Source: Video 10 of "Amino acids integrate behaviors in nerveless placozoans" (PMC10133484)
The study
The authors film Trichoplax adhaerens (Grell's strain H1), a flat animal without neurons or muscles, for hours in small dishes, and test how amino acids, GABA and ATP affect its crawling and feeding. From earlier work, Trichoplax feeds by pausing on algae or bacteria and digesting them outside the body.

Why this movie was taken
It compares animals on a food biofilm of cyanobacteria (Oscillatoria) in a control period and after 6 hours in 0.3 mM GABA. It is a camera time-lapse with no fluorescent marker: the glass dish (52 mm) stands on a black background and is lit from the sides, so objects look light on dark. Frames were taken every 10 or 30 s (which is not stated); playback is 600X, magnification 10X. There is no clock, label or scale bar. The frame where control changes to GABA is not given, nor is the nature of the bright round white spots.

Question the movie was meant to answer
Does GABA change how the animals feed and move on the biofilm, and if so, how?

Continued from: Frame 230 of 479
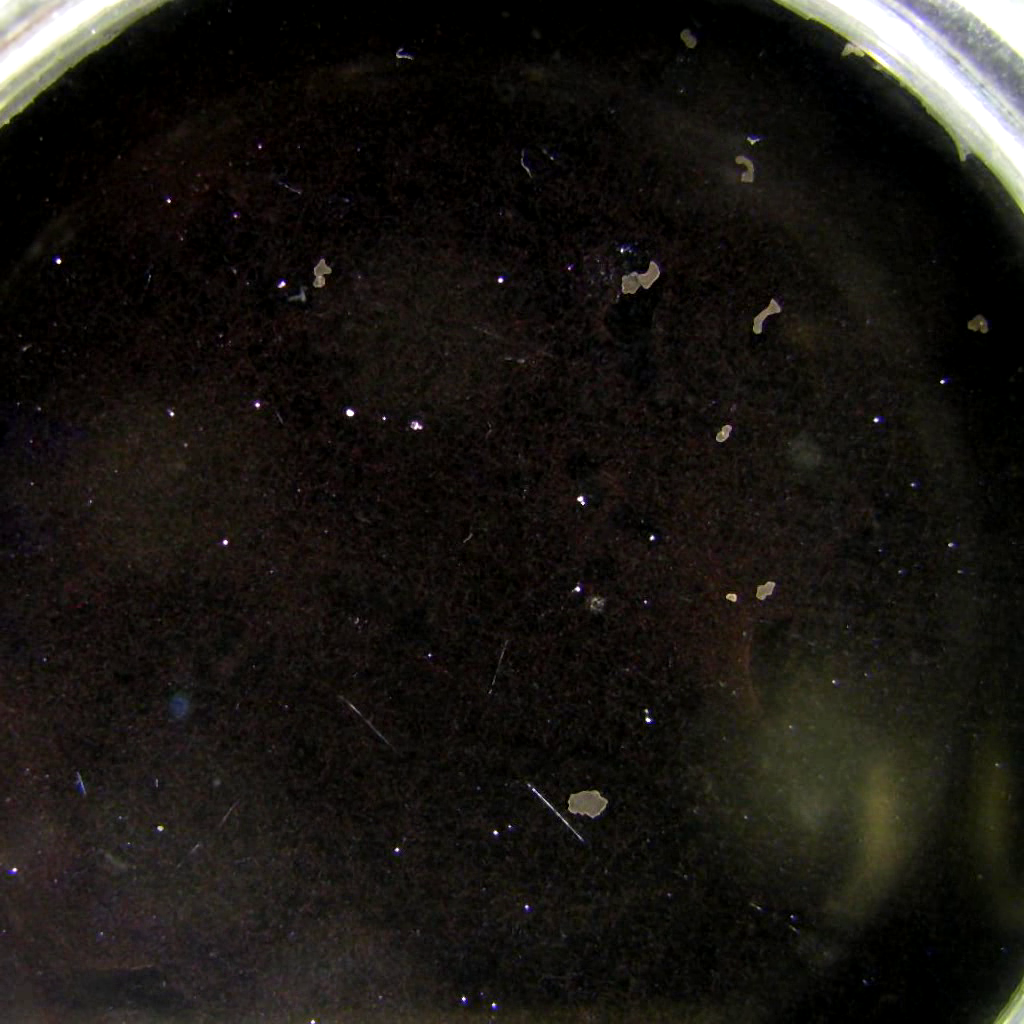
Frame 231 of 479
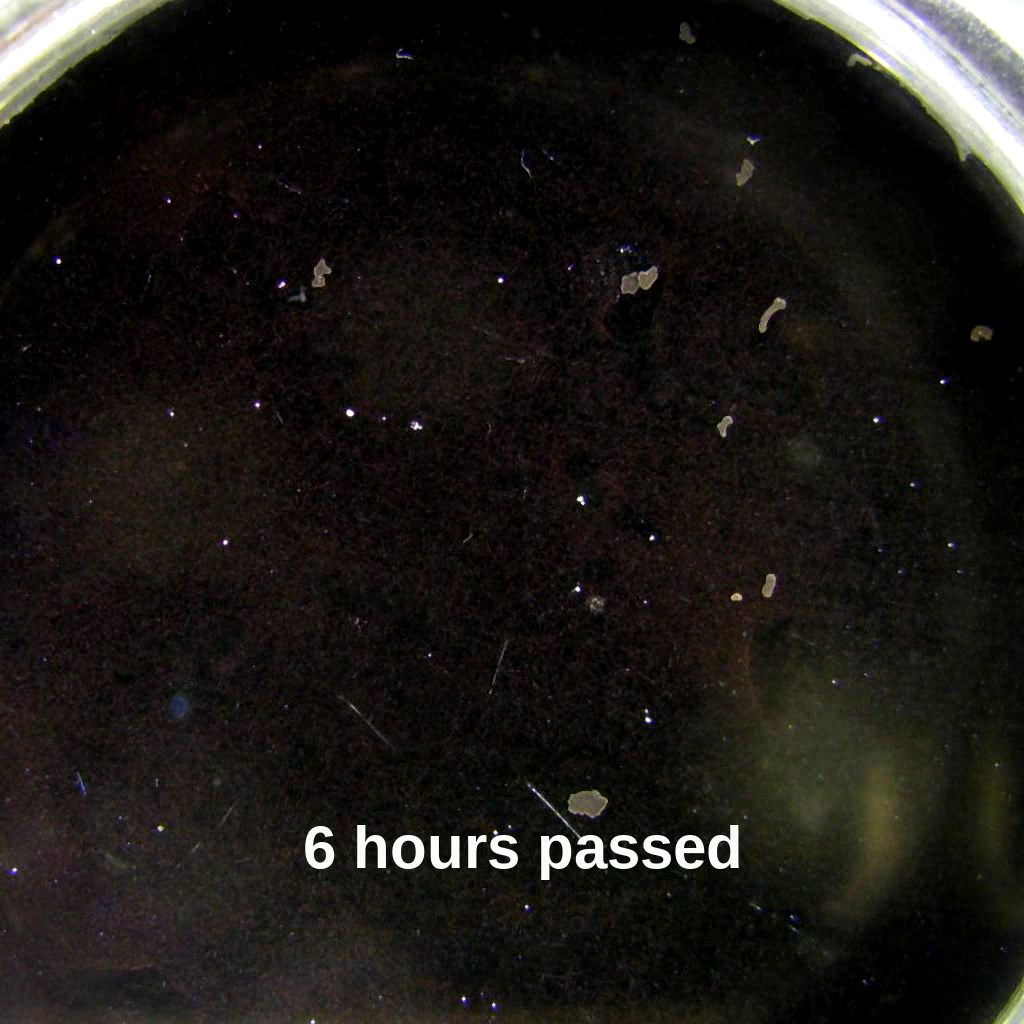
The animals are still in the state seen before the switch, and the movie is about to skip time. The caption announces six hours passed, yet every animal sits only a small step from its last position, so the gap must come after this frame, not before it. That makes the preceding behaviour very likely the control baseline, with 6 hours in GABA to follow, although the caption does not name the drug.

At this endpoint, the large animal keeps its broad disc and place, consistent with arrested lower cilia and a feeding pause. The patch pair stays in contact while one partner rounds up. The animal that left the patch edges onward as a curved bar, and the central one draws out into a bar beside its still-contracted tiny neighbour.

The control animals therefore already pause, touch and contract reversibly, so a GABA effect must appear as a change in how often, how long or how synchronously they do so.

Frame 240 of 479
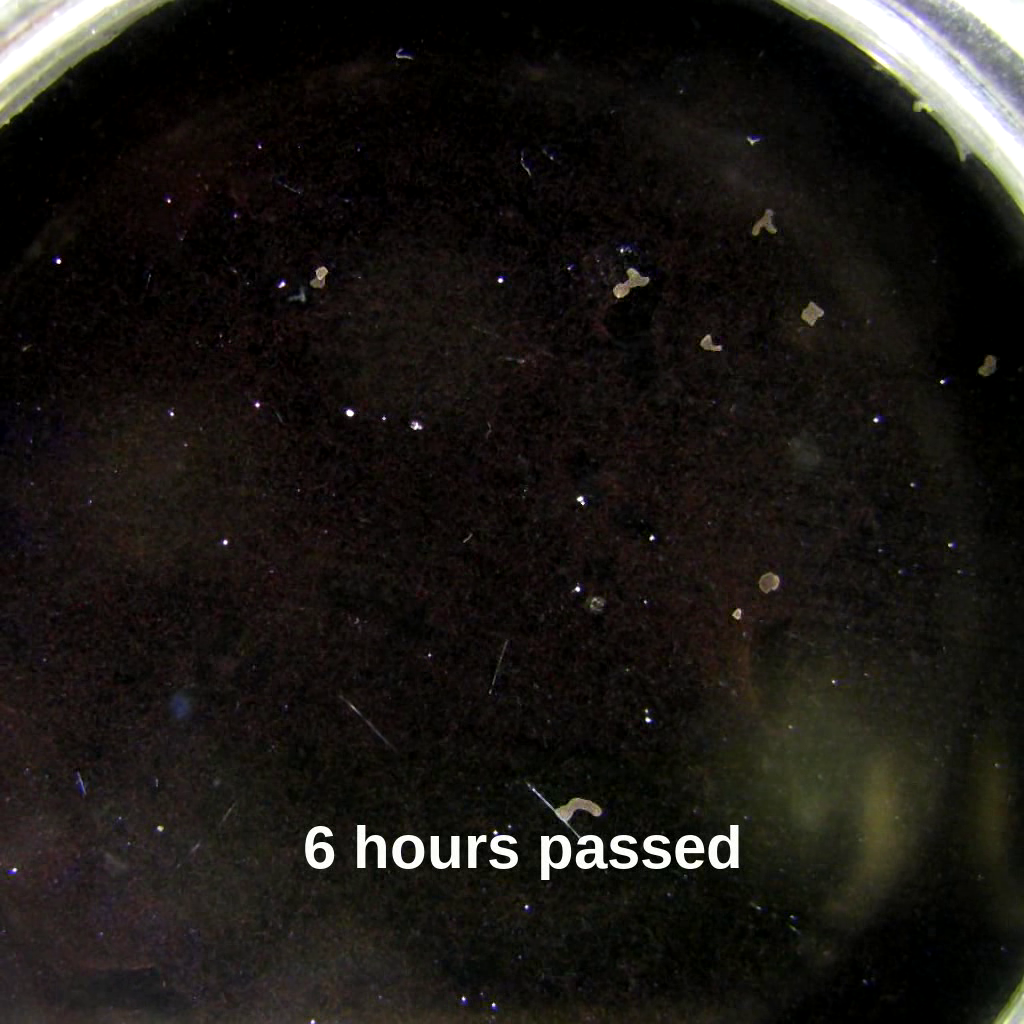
The animals are still one continuous population, each traceable in short steps while the caption stays up. No six-hour gap has occurred here, so the last note's inference that the skip would follow frame 231 directly was premature, and this is probably still control behaviour.

The large animal ends its apparent feeding pause: it holds its broad disc at first, then indents one side and folds into an arch almost in place. Contraction of the sheet therefore seems to come before any renewed gliding. The animal beside the tiny one does the reverse, rounding from a bar into a smooth disc and staying put, as expected if its ventral cilia slow over food.

Meanwhile a small animal glides several body lengths toward the patch, perhaps by chance. The one that had left the patch stretches thin, curls and re-spreads as a squarish sheet while moving away. The patch pair stays in contact but narrows and becomes more lobed. Pauses thus begin and end independently within minutes.

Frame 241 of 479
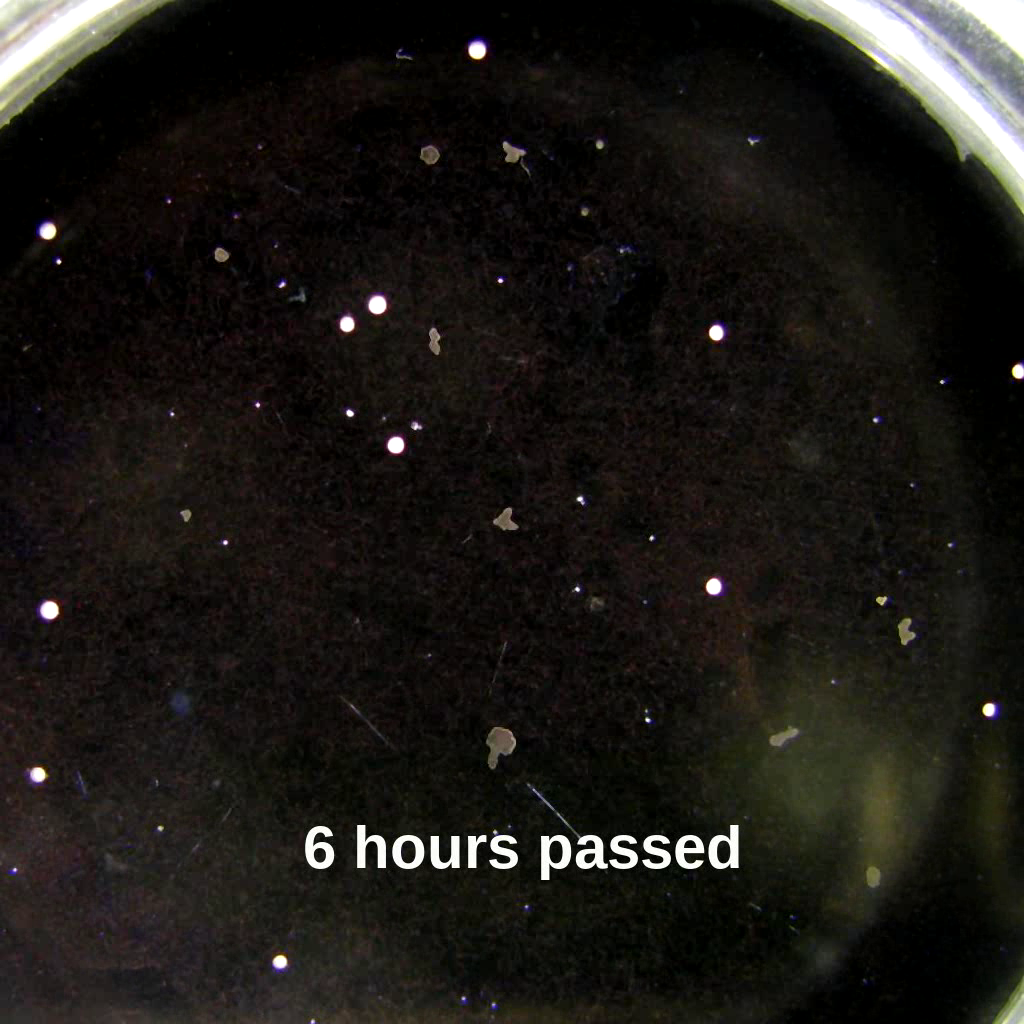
The animals have now passed through the six-hour gap, which falls between these two frames, so this is very likely the first view after prolonged GABA. Individuals can no longer be traced: every animal has a new place, the patch beside the film edge is empty, and others lie across film that had few or none. Their positions thus reflect hours of unseen travel.

The film has changed too. The brighter margin beside the old patch has faded, and several other places that were as bright as their surroundings before the gap are now thin. Grazing during the gap would explain this best, although shedding or handling is possible and the moment GABA went in is unknown.

The animals remain flat, ranging from discs to waisted and lobed sheets, and the largest carries a narrow extension. GABA has therefore not left them uniformly contracted or visibly disintegrating, though one frame cannot show pausing or feeding. About eleven are in view, much as before, so nothing here points to fission.

About a dozen large, smooth, very bright spheres, and two small ones, are new. They are probably gas bubbles, perhaps oxygen from the photosynthesising cyanobacteria or air introduced during handling, though balled-up or floating animals cannot be excluded.

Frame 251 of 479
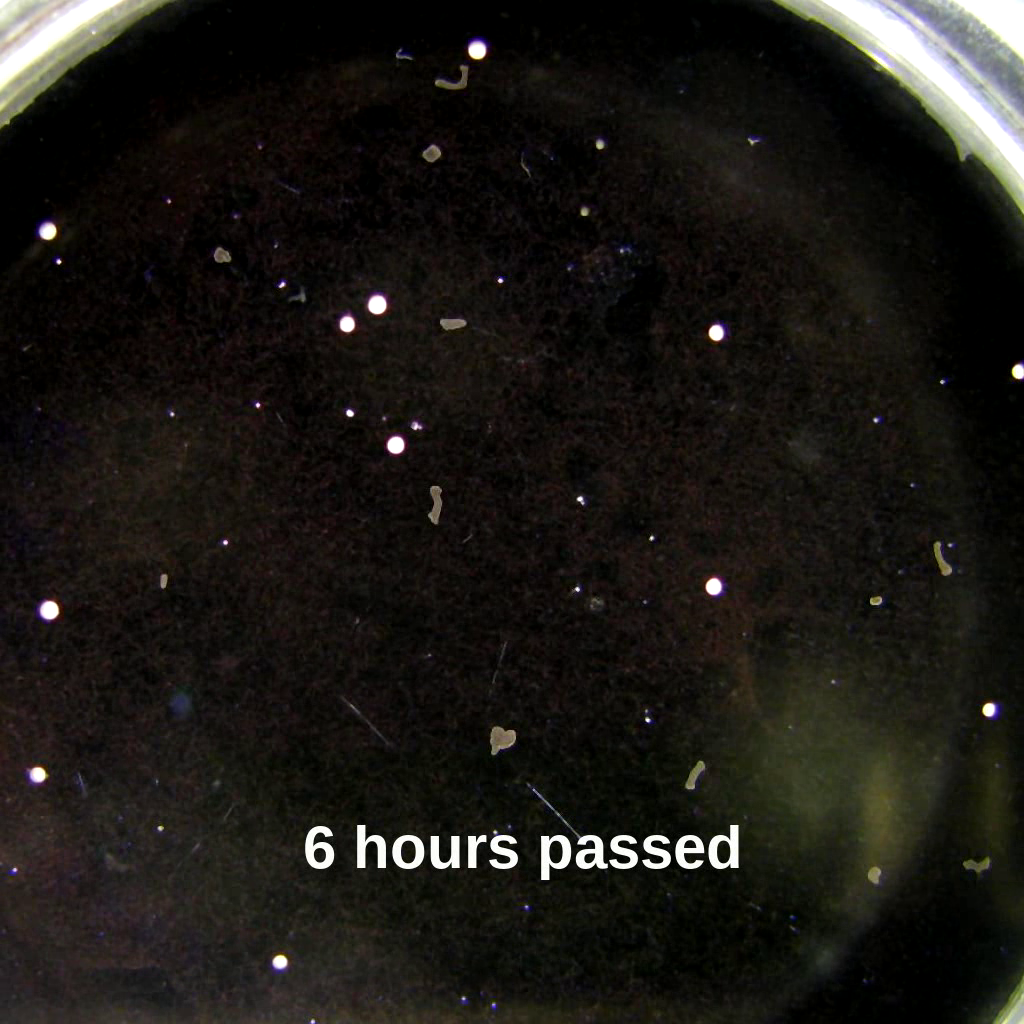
After six hours, very likely in GABA, the animals still divide into stayers and travellers, so neither gliding nor stopping has been abolished. The disc nearest the upper rim, its small neighbour and two others hold their places with only slight reshaping, consistent with largely arrested ventral cilia. Five others glide two or more body lengths in different directions, continually rebuilding their outlines: lobed sheets draw out into narrow, bent bars, probably through uneven contraction combined with ciliary pull. More travellers are elongated at once than in most control views, which may hint at altered contractility, but similar bars occurred before.

The large animal stays put while drawing in its extension and becoming heart-shaped, so that extension was reversible reshaping, not fission under way. Another animal enters from the rim, so the population in view is not closed and its size says little about fission. The bright spheres, including the two small ones, remain fixed and unchanged, favouring attached bubbles over balled-up animals.

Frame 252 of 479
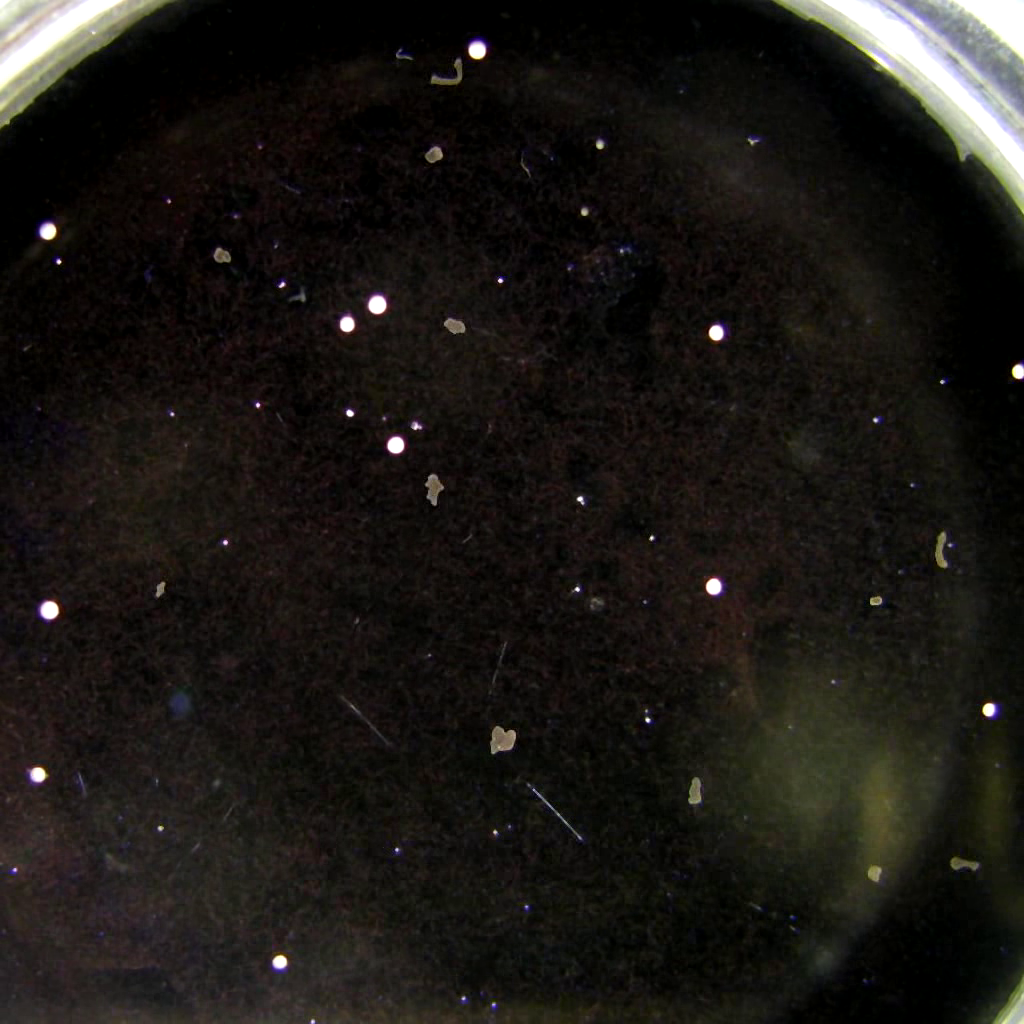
The animals keep reshaping on a scale of seconds, and their elongated forms prove short-lived. Within this one step (10 or 30 s), the bar-shaped animal at the centre broadens into a knobbly, lobed sheet while gliding on by about half its length, and the bar above it widens almost in place. The one beyond the large animal straightens and thickens as it advances. Relaxation of contracted epithelial cells probably lets these sheets spread while ventral cilia still propel some of them. This weakens my earlier hint that GABA had altered contractility, since the bars are passing phases, as in control.

The hook-shaped animal near the upper rim does the opposite, its arms drawing thinner, so the animals remain unsynchronised. The recent arrival keeps gliding inward. The large animal and the nearby discs hold their places, consistent with arrested cilia and possible feeding, though digestion is not visible. One step is too short to compare pause lengths with control.

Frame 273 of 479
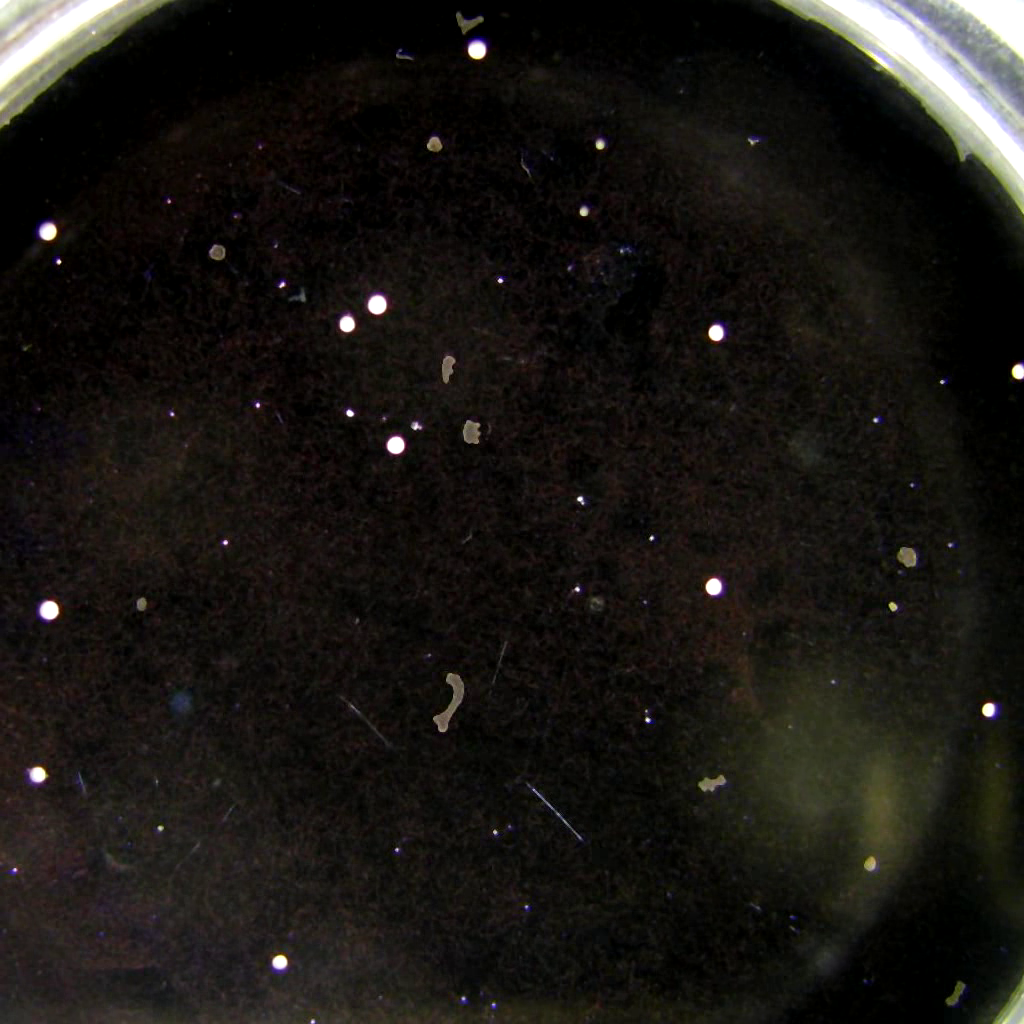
The large animal ends its stay by contracting, then reworking its whole sheet. Its area first falls by nearly half while it holds its place and one edge turns bright, probably a fold; it then draws out into three narrow arms and finally merges them into a single curved bar, moving only about two body widths. Different regions probably pull in different directions until one axis wins; the tissue stays connected, so this is not fission. It remains narrow or branched for half the interval, so my claim that elongated forms are short-lived was too general.

The disc nearest the upper rim stays put but tightens, spreads to full area and tightens again about 19 frames later (3 or 10 minutes), and its small neighbour contracts and re-spreads once. This is the spread, hold and contract cycle of the control animals, so prolonged GABA has not abolished it.

Two central animals wander with repeated turns and end near each other without touching, while another loops out and back. None of the three makes a lasting stop here. Such turning keeps them over the same film, which could suit local searching, though that is a guess. The bar near the side rim relaxes into a disc. Others glide to or along the rim. Behaviour is still unsynchronised.

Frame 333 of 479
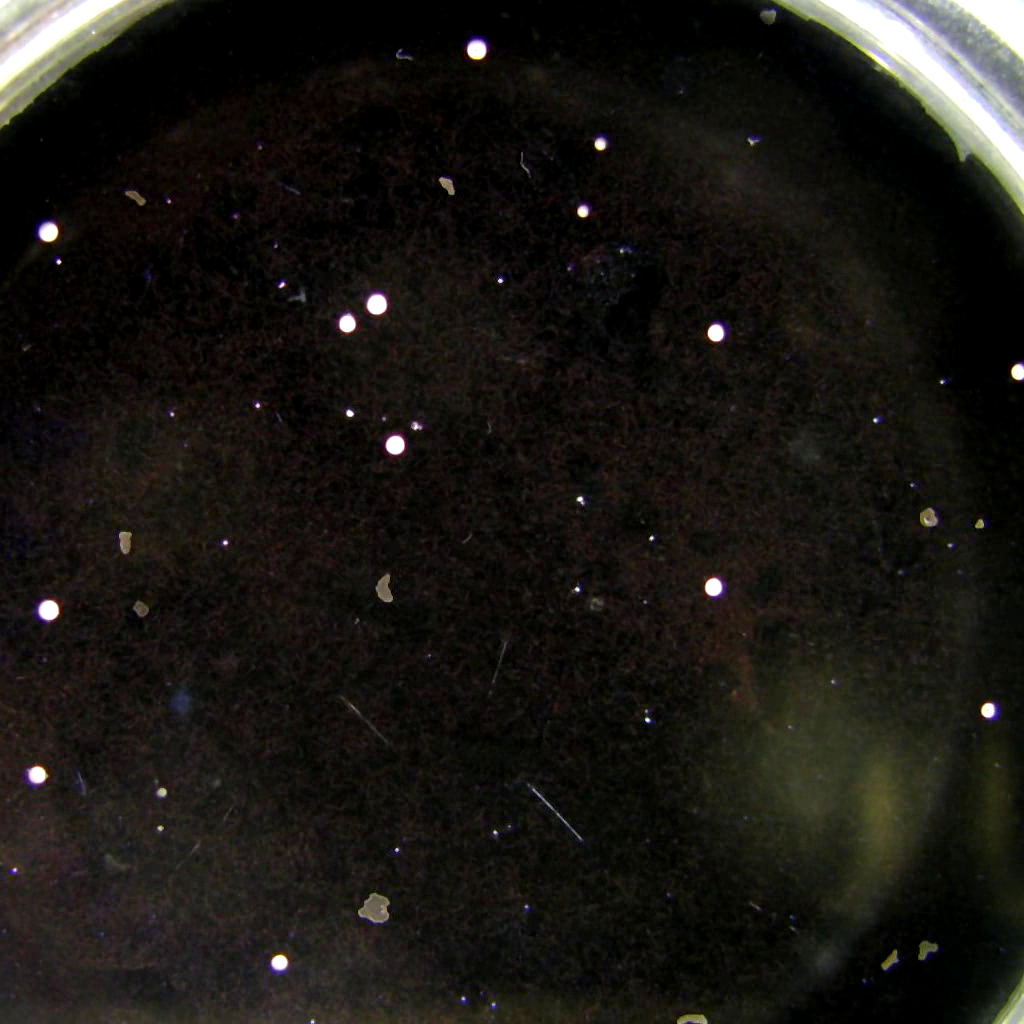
The resting animals set off one after another. The disc nearest the upper rim, its small neighbour and the one lower down near the side rim all stay for about half the interval or longer, pulsing between broad and tight, then glide away. The upper disc first tightens into a bright spot. From other work, *Trichoplax* typically constricts as a feeding pause ends (PMC4558020), which fits this departure. The film the upper disc uncovers is much darker than its surroundings, though it was not before the six-hour gap, so grazing there is likely, partly perhaps before this view. These departures are loosely clustered, which may be chance; other animals keep their places, so the group has not switched together.

The large animal travels as a long bar, folds into a bright knot and reopens almost in place as a lobed disc, a full contraction cycle still intact after GABA. The two central animals meet, then part and travel separately without a lasting stop, so long searching runs and feeding-like stays coexist. One control animal also travelled that long without stopping.

A new bright sphere appears and two small ones enlarge while staying put, strengthening the gas-bubble reading; the gas is probably oxygen from the cyanobacteria.

